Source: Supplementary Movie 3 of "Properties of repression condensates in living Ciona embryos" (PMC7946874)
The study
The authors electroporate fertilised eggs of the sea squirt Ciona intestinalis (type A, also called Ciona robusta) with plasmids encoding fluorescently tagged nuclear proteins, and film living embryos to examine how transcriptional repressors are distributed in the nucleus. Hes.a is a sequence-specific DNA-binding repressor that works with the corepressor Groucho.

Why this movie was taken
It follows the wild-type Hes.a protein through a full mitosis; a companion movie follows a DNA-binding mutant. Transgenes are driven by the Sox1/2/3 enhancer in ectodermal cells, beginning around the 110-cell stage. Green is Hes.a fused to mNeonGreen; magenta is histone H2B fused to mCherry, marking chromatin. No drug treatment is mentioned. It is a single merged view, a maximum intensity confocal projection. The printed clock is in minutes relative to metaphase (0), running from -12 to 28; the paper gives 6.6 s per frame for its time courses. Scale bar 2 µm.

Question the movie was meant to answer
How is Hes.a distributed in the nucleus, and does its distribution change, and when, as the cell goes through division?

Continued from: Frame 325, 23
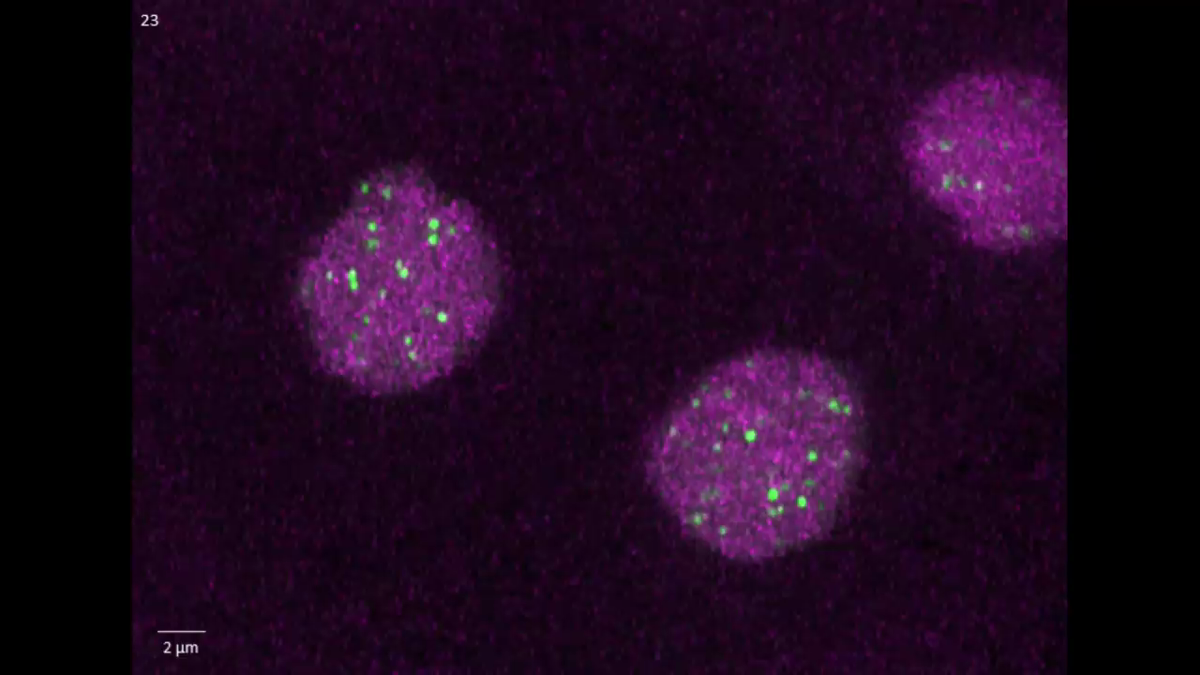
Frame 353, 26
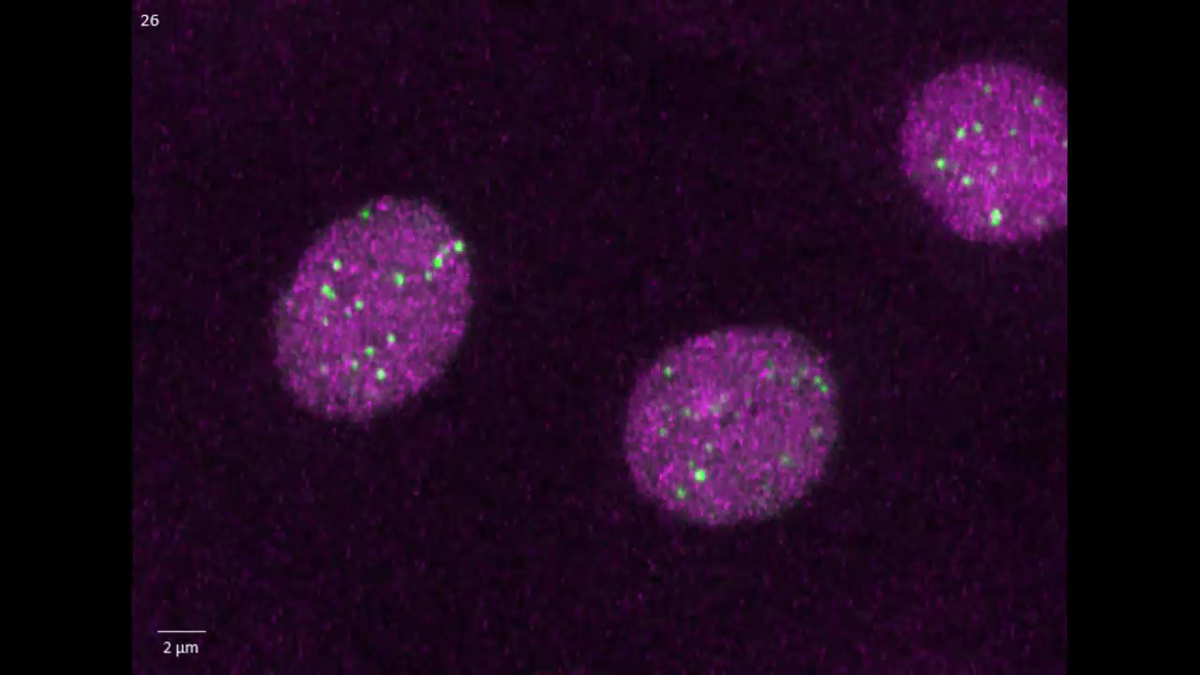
Both daughters are still in interphase, keeping their Hes.a assemblies roughly in balance, at about twenty puncta in one nucleus and twenty-five in the other. Counts and brightness flicker; the second nucleus loses about a quarter of its puncta signal by 26, but its diffuse Hes.a does not fall, so this is not the start of mitotic dissolution. H2B stays finely grained, so neither nucleus is visibly preparing to divide.

The lobed nucleus loses its lobe within about a minute, is dented on one side during 24, and regains a smooth oval outline by 25. The changes are therefore brief, elastic deformations, probably from passing cytoskeletal forces, and its puncta survive them.

In the other sister, a bright punctum and a dimmer partner appear to stay about 1 µm apart from late 23 to 26 while the nucleus drifts. Separate anchoring to chromatin would explain why they neither part nor merge. Several puncta line up at the oval nucleus's edge by 26, perhaps along one chromatin region, though projection could align them by chance.

The neighbour still has about eight to ten bright puncta, and its diffuse Hes.a keeps rising, consistent with its later rebuilding.

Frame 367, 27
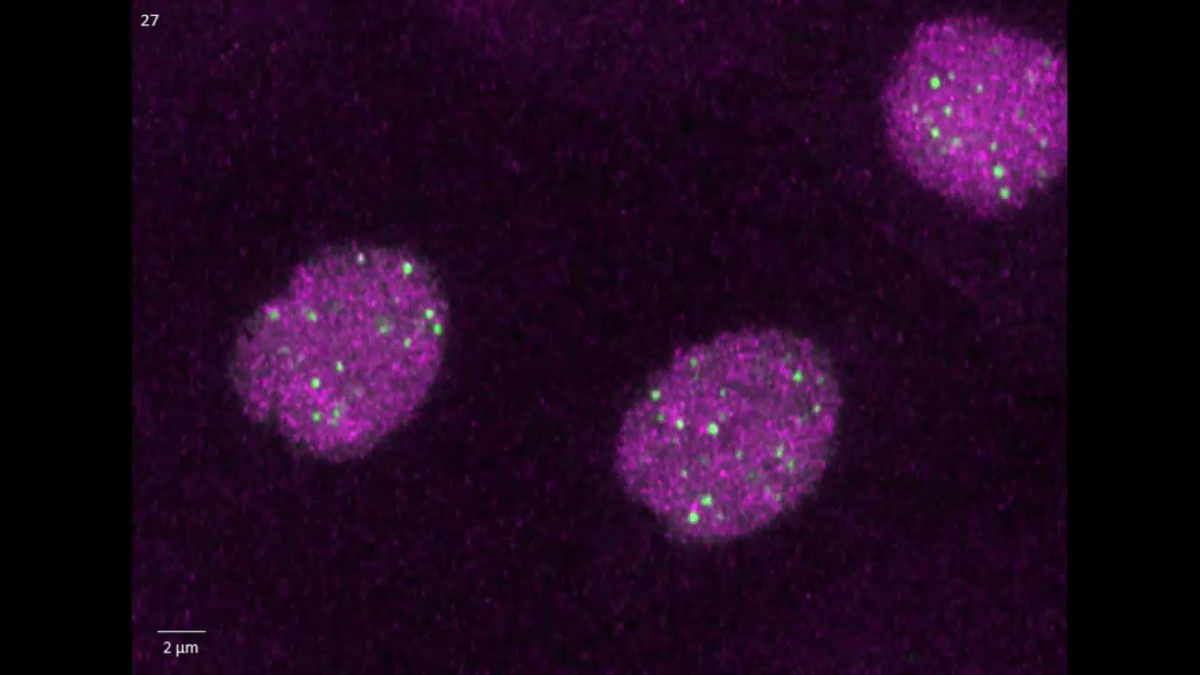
Both daughters are still in interphase, and their Hes.a assemblies ride with the nucleus as it is deformed. The nucleus that had recovered its oval outline first rounds up, then within the last half minute or so becomes notched on one side, setting off a lobe again. This recurrence suggests repeated cytoskeletal pushing or pulling. The mother's nucleus was also indented at mitotic entry, but here H2B stays finely grained and the puncta persist, so the notch alone does not signal division.

In this nucleus, a group of puncta near one edge keeps a recognisable arrangement through most of the interval, supporting a shared chromatin anchor. A bright central member then dims while its edge neighbours remain, which could be local Hes.a release or movement out of focus. The sister's earlier dimming reverses, confirming it was flicker.

In the neighbour, an elongated spot resolves into two puncta about 1 µm apart, probably separate sites that had lain close or overlapped in projection.

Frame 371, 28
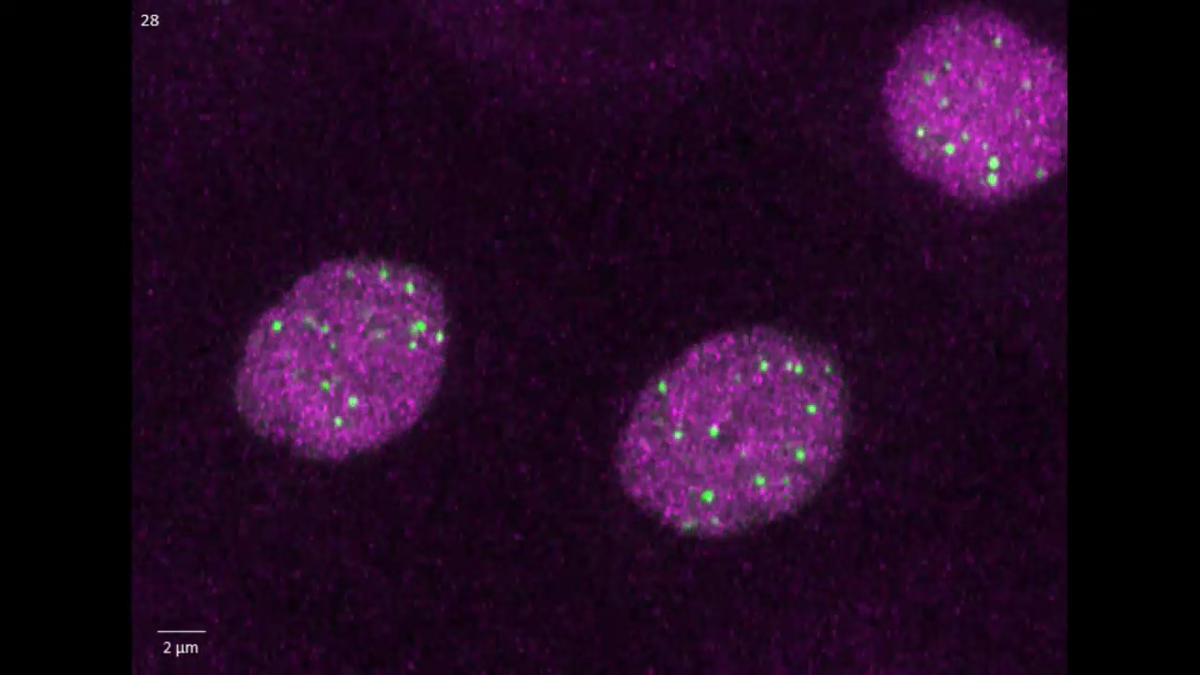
The daughters end the movie in interphase, with Hes.a assemblies maintained and H2B still finely grained. The notched nucleus springs back towards an oval within seconds, with only slight indentations returning, so its deformation is again elastic and probably caused by brief cytoskeletal force.

Inside it, a cluster near one edge keeps its arrangement, supporting chromatin anchoring. Its central member brightens again, then dims by 28; the earlier dimming was therefore reversible, and movement through focus is likelier than lasting Hes.a release. Two interior puncta seem to draw within about 0.5 µm, then lie over 1 µm apart without merging, although their identities are uncertain. The neighbour's close pair also stays separate.

Over the whole movie, Hes.a puncta dissolve at mitotic entry, are not visibly carried on segregating chromosomes, and reassemble after chromatin relaxes. Each daughter ends with twenty to twenty-five puncta against fifty to sixty in the mother, yet its diffuse nuclear Hes.a is back at about the mother's level. A shortage of free protein in the nucleus is therefore not a simple explanation; less total Hes.a at a buffered free concentration, or fewer available DNA sites, would fit. Wild-type protein alone cannot show whether DNA binding builds the puncta. In the companion movie the DNA-binding mutant also forms puncta, about twenty per nucleus, loses them at mitotic entry and regains them afterwards, so DNA binding is not needed for the cycle itself.

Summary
Hes.a is a DNA-binding repressor that works with Groucho to silence genes in these ectodermal cells. In interphase the nucleus holds it in fifty to sixty puncta above a weak diffuse pool (-12 to about -7). At mitotic entry the puncta decline from about -6, to thirty by -5, twenty by -4 and ten to fifteen at -3, while the nuclear haze halves. The rest of the haze then disperses within about 40 seconds as H2B condenses and the cytoplasmic signal rises, so the envelope has probably opened and diluted the protein. Two bright puncta seem to merge at that moment. One punctum lingers near the metaphase plate at 0, not held by chromatin, and disappears by 2, so neither chromatid set visibly carries Hes.a.

The daughters relax their chromatin by about 6. Hes.a returns as haze between 5 and 6 and as faint puncta before 7, probably by reimport, with new synthesis possible. Puncta reach fifteen to twenty per nucleus by 12, then mainly brighten. One sister settles near twenty; the other peaks near thirty around 21 and ends in the low to mid twenties. A neighbour repeats the recovery later, relaxing its H2B by 12-13 and gaining clear puncta at 17-18, so each cell's own cycle probably sets the timing.

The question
Hes.a is concentrated in many discrete nuclear puncta during interphase, and this distribution changes with division. The puncta dissolve between about -6 and -2, are absent from the separating chromatids at 2, and reassemble from late 6 onward. The movie answers the distribution and timing clearly: -12 shows the mother's pattern, -5 to -2 the loss, 2 the absence, and 8 to 15 the return. It only partly addresses mechanism. In the companion movie the DNA-binding mutant forms fewer puncta, about twenty per nucleus before division, yet loses and regains them at similar stages. DNA binding is therefore not required to build or dissolve puncta, but probably influences how many form. Overexpression could contribute, projection hides depth, and sparse Hes.a on mitotic chromosomes cannot be excluded.

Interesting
First, puncta lose about three quarters of their signal before Hes.a visibly spills into the cytoplasm, so a mitotic signal, perhaps Cdk1 phosphorylation of Hes.a or Groucho, may release them before the envelope opens. I am fairly sure of the order and unsure of the cause. Imaging an envelope or import marker, inhibiting Cdk1 briefly, and mutating phosphosites would test it.

Second, close puncta in interphase nuclei touch or stay within about 1 µm without lasting fusion, and a companion movie of neighbouring wild-type puncta shows the same, yet two bright ones appear to coalesce as the envelope opens. This could mean that chromatin tethers normally keep liquid-like assemblies apart and mitosis releases them. I am moderately sure, because projection blurs identities and this is one event. Three-dimensional tracking with labelled Hes.a target loci, in wild type and mutant, would test it.

Third, by 28 diffuse nuclear Hes.a is back at about the mother's level, but the daughters have only about half her puncta number and puncta signal. A condensate at equilibrium would keep the free pool constant while total protein differs; alternatively, daughters early in their cycle may offer fewer unreplicated sites. I have low confidence, since display scaling, focus and bleaching are uncontrolled. Total-protein measurements, a replication marker and longer filming would separate these.

